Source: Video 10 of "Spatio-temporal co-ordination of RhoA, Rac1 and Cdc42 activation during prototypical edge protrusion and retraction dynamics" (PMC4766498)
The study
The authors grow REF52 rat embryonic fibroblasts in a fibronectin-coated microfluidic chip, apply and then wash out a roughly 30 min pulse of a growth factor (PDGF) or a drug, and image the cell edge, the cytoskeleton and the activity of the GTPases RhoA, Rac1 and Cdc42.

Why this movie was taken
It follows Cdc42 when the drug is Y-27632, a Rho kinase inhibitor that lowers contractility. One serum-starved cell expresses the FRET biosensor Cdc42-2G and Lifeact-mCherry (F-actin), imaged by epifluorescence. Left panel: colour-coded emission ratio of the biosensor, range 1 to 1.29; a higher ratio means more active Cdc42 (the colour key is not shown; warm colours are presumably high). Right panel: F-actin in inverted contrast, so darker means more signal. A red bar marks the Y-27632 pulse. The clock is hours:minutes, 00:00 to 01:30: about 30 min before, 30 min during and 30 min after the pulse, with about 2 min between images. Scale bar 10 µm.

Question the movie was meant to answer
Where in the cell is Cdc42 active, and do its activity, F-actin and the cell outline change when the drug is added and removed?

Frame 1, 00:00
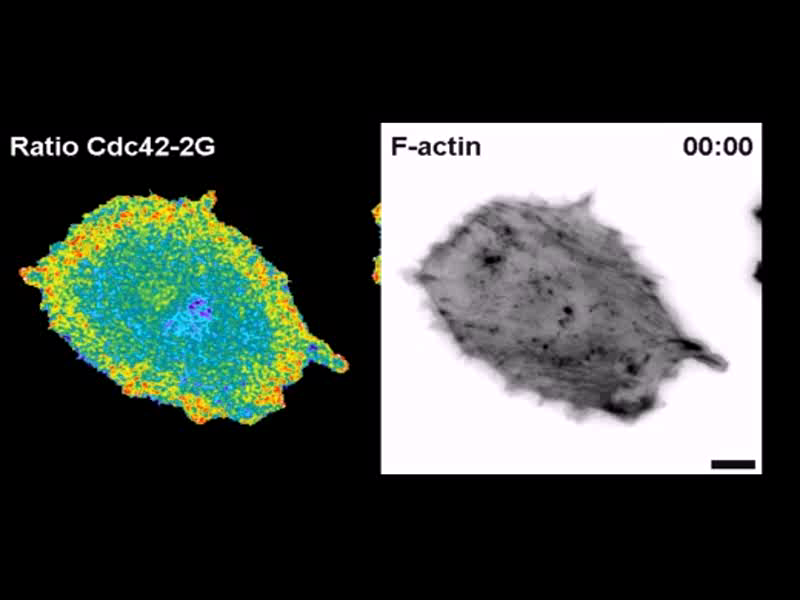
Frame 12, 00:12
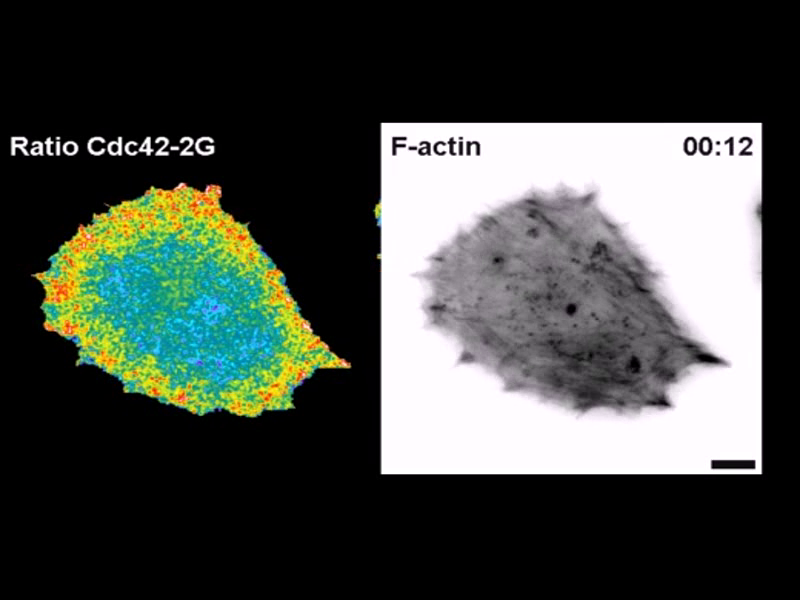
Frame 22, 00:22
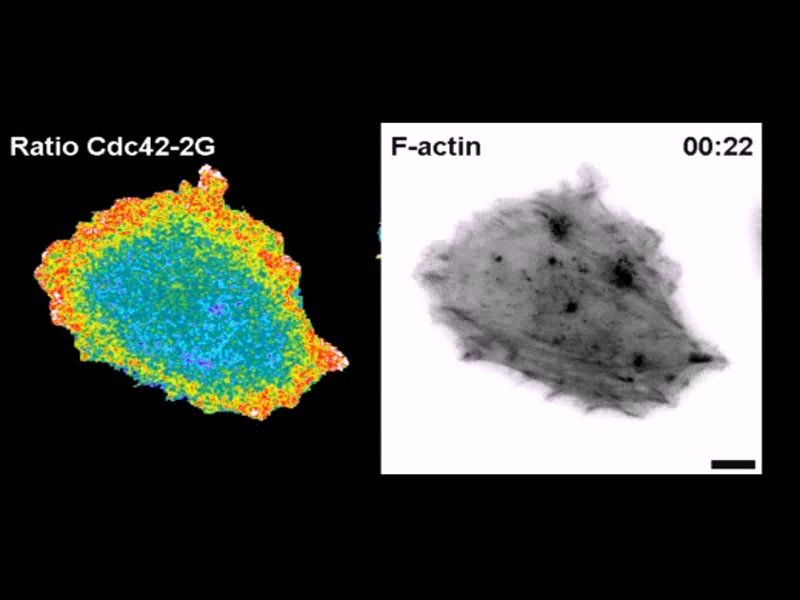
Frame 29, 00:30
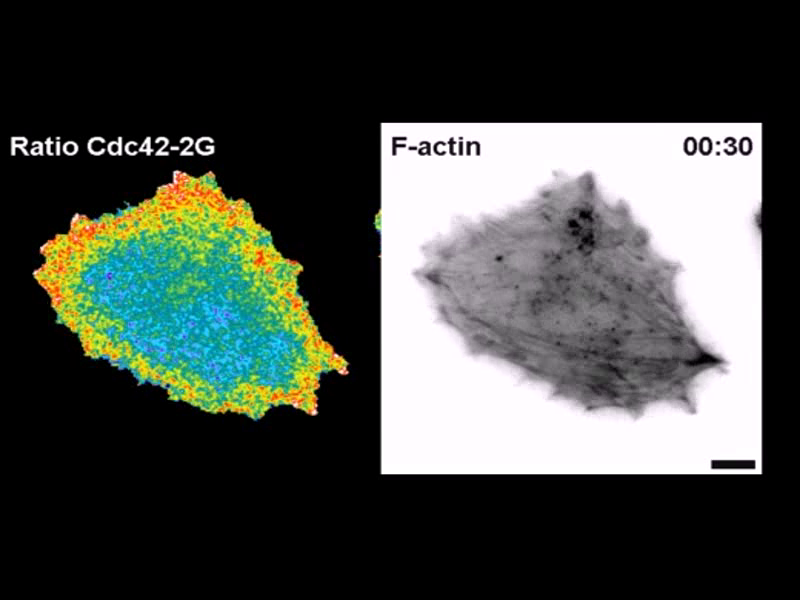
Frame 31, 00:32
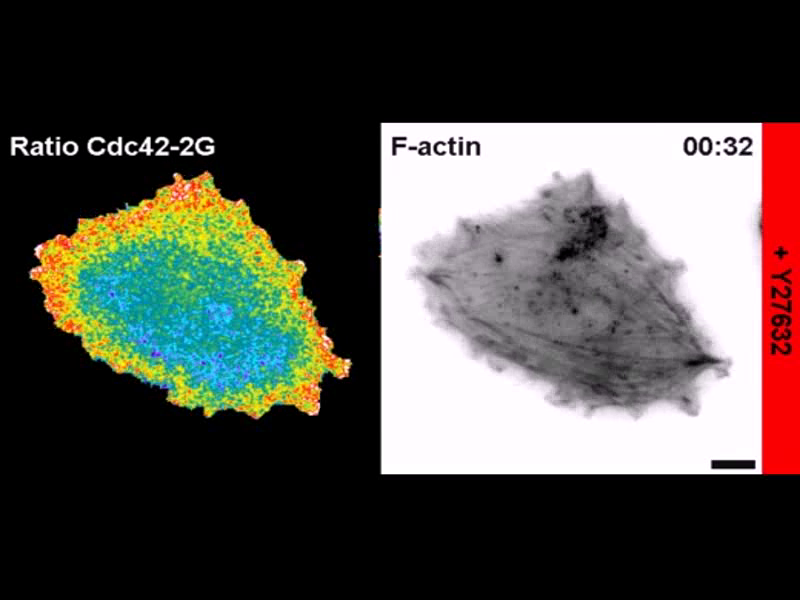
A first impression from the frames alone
An F-actin cluster reassembles at its earlier site after an absence of about 20 minutes. Seen: a compact F-actin cluster sits just inside the anchored process from 00:00 to 00:22. It is lost or unrecognisable once stress fibres fill this region at 00:26-00:30, and stays absent through the early drug frames. In the fixed-field close-ups, a dotted cluster is back at essentially the same substrate position by 00:52, opens into a ring at 01:02 and is nearly gone by 01:08. The flank cluster of 00:16-00:22 also lies close to where the flank mass appears late in the pulse. Inference: the cell or matrix may keep a marked site (remnant adhesion scaffold, microtubule or vesicle delivery point, altered fibronectin patch) that licenses podosome-like assembly whenever tension is low. The notes describe the late cluster as new and do not link it to the earlier one. Coincidence is possible with only one or two sites.

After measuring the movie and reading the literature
Actin cluster regrows where a dot remained
In one drug-treated fibroblast an actin patch that seemed to vanish and return had left a tiny stationary dot behind, but across four cells such dots were no more likely than other spots to grow a new patch.

The first reader saw an actin cluster near the anchored process vanish for about 20 minutes and reassemble at the same place, and inferred a marked site. Two results go against this. The place was not empty, and lasting actin dots do not generally foretell clusters.

The two clusters are real. The early one occupies about (629-639, 360-372) until 00:22; the later one is around (636,361) at 00:52, ring-like at 01:02 and mostly gone by 01:08. Between them, a dot about 1 µm wide is resolved in 13 of 14 images from 00:24 to 00:50, the exception being 00:32, when stress fibres cross it. From 00:34 to 00:48 it hardly moves (SD about 0.1 µm). It brightens at 00:50 and the cluster follows. The reader named a faint persistent structure as the refuting result.

Does the dot seed the regrowth? I tested it in all four Y-27632 movies with a usable F-actin panel. Of 47 dots that lasted through 00:34-00:48, 8 grew into a cluster by 01:06: 2 of 8 in S10, 5 of 17 in S8, 1 of 12 in S9, 0 of 10 in S4. Radius-matched points would give about 10. Conversely, 0 of 46 growth maxima lay on a dot; moving to the onset peak gives 4 of 46, but that step favours bright dots. With 16 growth sites in the main cell, one landing within 3 px of a dot by chance is about 12% likely. S4 holds one hand-picked site that swells repeatedly within 1-5 px, yet without a steady dot before its first long burst. The S9 cluster also lacked one. The flank masses travel and are not a re-used site.

So what is seen is one stationary dot, in one cell, that outlasts a cluster and is later covered by another. That it is a podosome core, is ventral, or causes regrowth is untested: the movie is epifluorescence of F-actin alone, and a stable vesicle is not excluded. Changing contrast argues against a camera defect.

The paper does not report it. Figures 1, 2 and 5 concern edges, stress fibres, VASP adhesions and GTPase ratios; its remnant templates are focal adhesions. The nearest known result is in dendritic cells, where about 17% of integrin sites host returning actin cores. What is left as new is a small fibroblast example. Labelling integrin and Tks5 by TIRF through two drug pulses would decide whether rare sites are truly re-used.

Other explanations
1. Coincidence: a stable dot that a cluster happened to cover. FOR: no enrichment in 47 dots; about 12% chance given 16 growth sites. AGAINST: closeness of onset (1.4 px), and the early cluster at the same place. About 35%, the leading rival on cause.
2. True disappearance, then re-formation at a marked site. AGAINST: dot in 13 of 14 images. FOR: one image (00:32) unresolved; in S4 the site has no steady dot over 00:42-00:50, before its first long burst, and falls to SNR 2.7 and 2.3 between bursts. About 12% for the main site; open for S4.
3. Vesicle or endosome bearing actin. Not excluded in epifluorescence; about 15% as identity of the dot.
4. Camera or dust defect. FOR: fixed position. AGAINST: spot contrast varies from 16 to 94 over 00:24-00:48 and is about 0 at 01:28. The jitter test was uninformative (x r=0.62, y r=-0.30). About 3%.
5. Ventral adhesive actin waves crossing the place. Fits the moving flank masses and the late ring, not the stationary dot.
Likelihoods overlap because identity, persistence and cause are separate questions.

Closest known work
Nearest, PMC4179490 (passages opened): in dendritic cells beta2 integrins form a persistent framework and about 17±3% of sites host the return of actin cores. Same: actin structure recurring at one fixed place. Differs: integrin imaged, dendritic cells, short-lived cores, no ROCK inhibitor. What is left as new: one dot in one fibroblast in which F-actin itself stayed and a cluster regrew over it during Y-27632, plus one recurrent S4 site; no general rule.
PMC5765046 (passages opened): rosettes in Src-transformed fibroblasts arise de novo or by fission; Y-27632 raises fission. Differs: transformed cells; no regrowth over a remaining dot in the passages read.
PMC3206032 (passages opened): adhesive ventral F-actin waves, frequency enhanced by blebbistatin. Resembles the flank masses, not the dot.
PMC3280177 (passages opened): REF52 puncta reminiscent of podosomes and rosettes, seen more after SM22 loss.
PMC10202956, PMC6401089 (titles and abstracts only): podosome wave model; phosphatidic-acid platforms.

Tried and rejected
- 20-minute absence: rejected, dot in 13 of 14 images.
- Dots predict clusters: not supported, 8 of 47 versus about 9.8 expected. The growth measure saw the known main site (+77 grey levels) but in S4 found no dot at the hand-picked site in 00:34-00:48.
- Flank as a re-used site: rejected, both masses travel.
- Earlier '0.4-0.8% chance' argument: too generous, since 16 growth sites give about 12%.
- Camera-defect jitter test: uninformative.
- Cdc42 ratio at the site: non-monotonic colour index and no matched control, no conclusion.
- Thresholded late-cluster centroid: contaminated by neighbours.
- Not runnable here: ring or adhesion marker at the site, TIRF, repeat pulses.

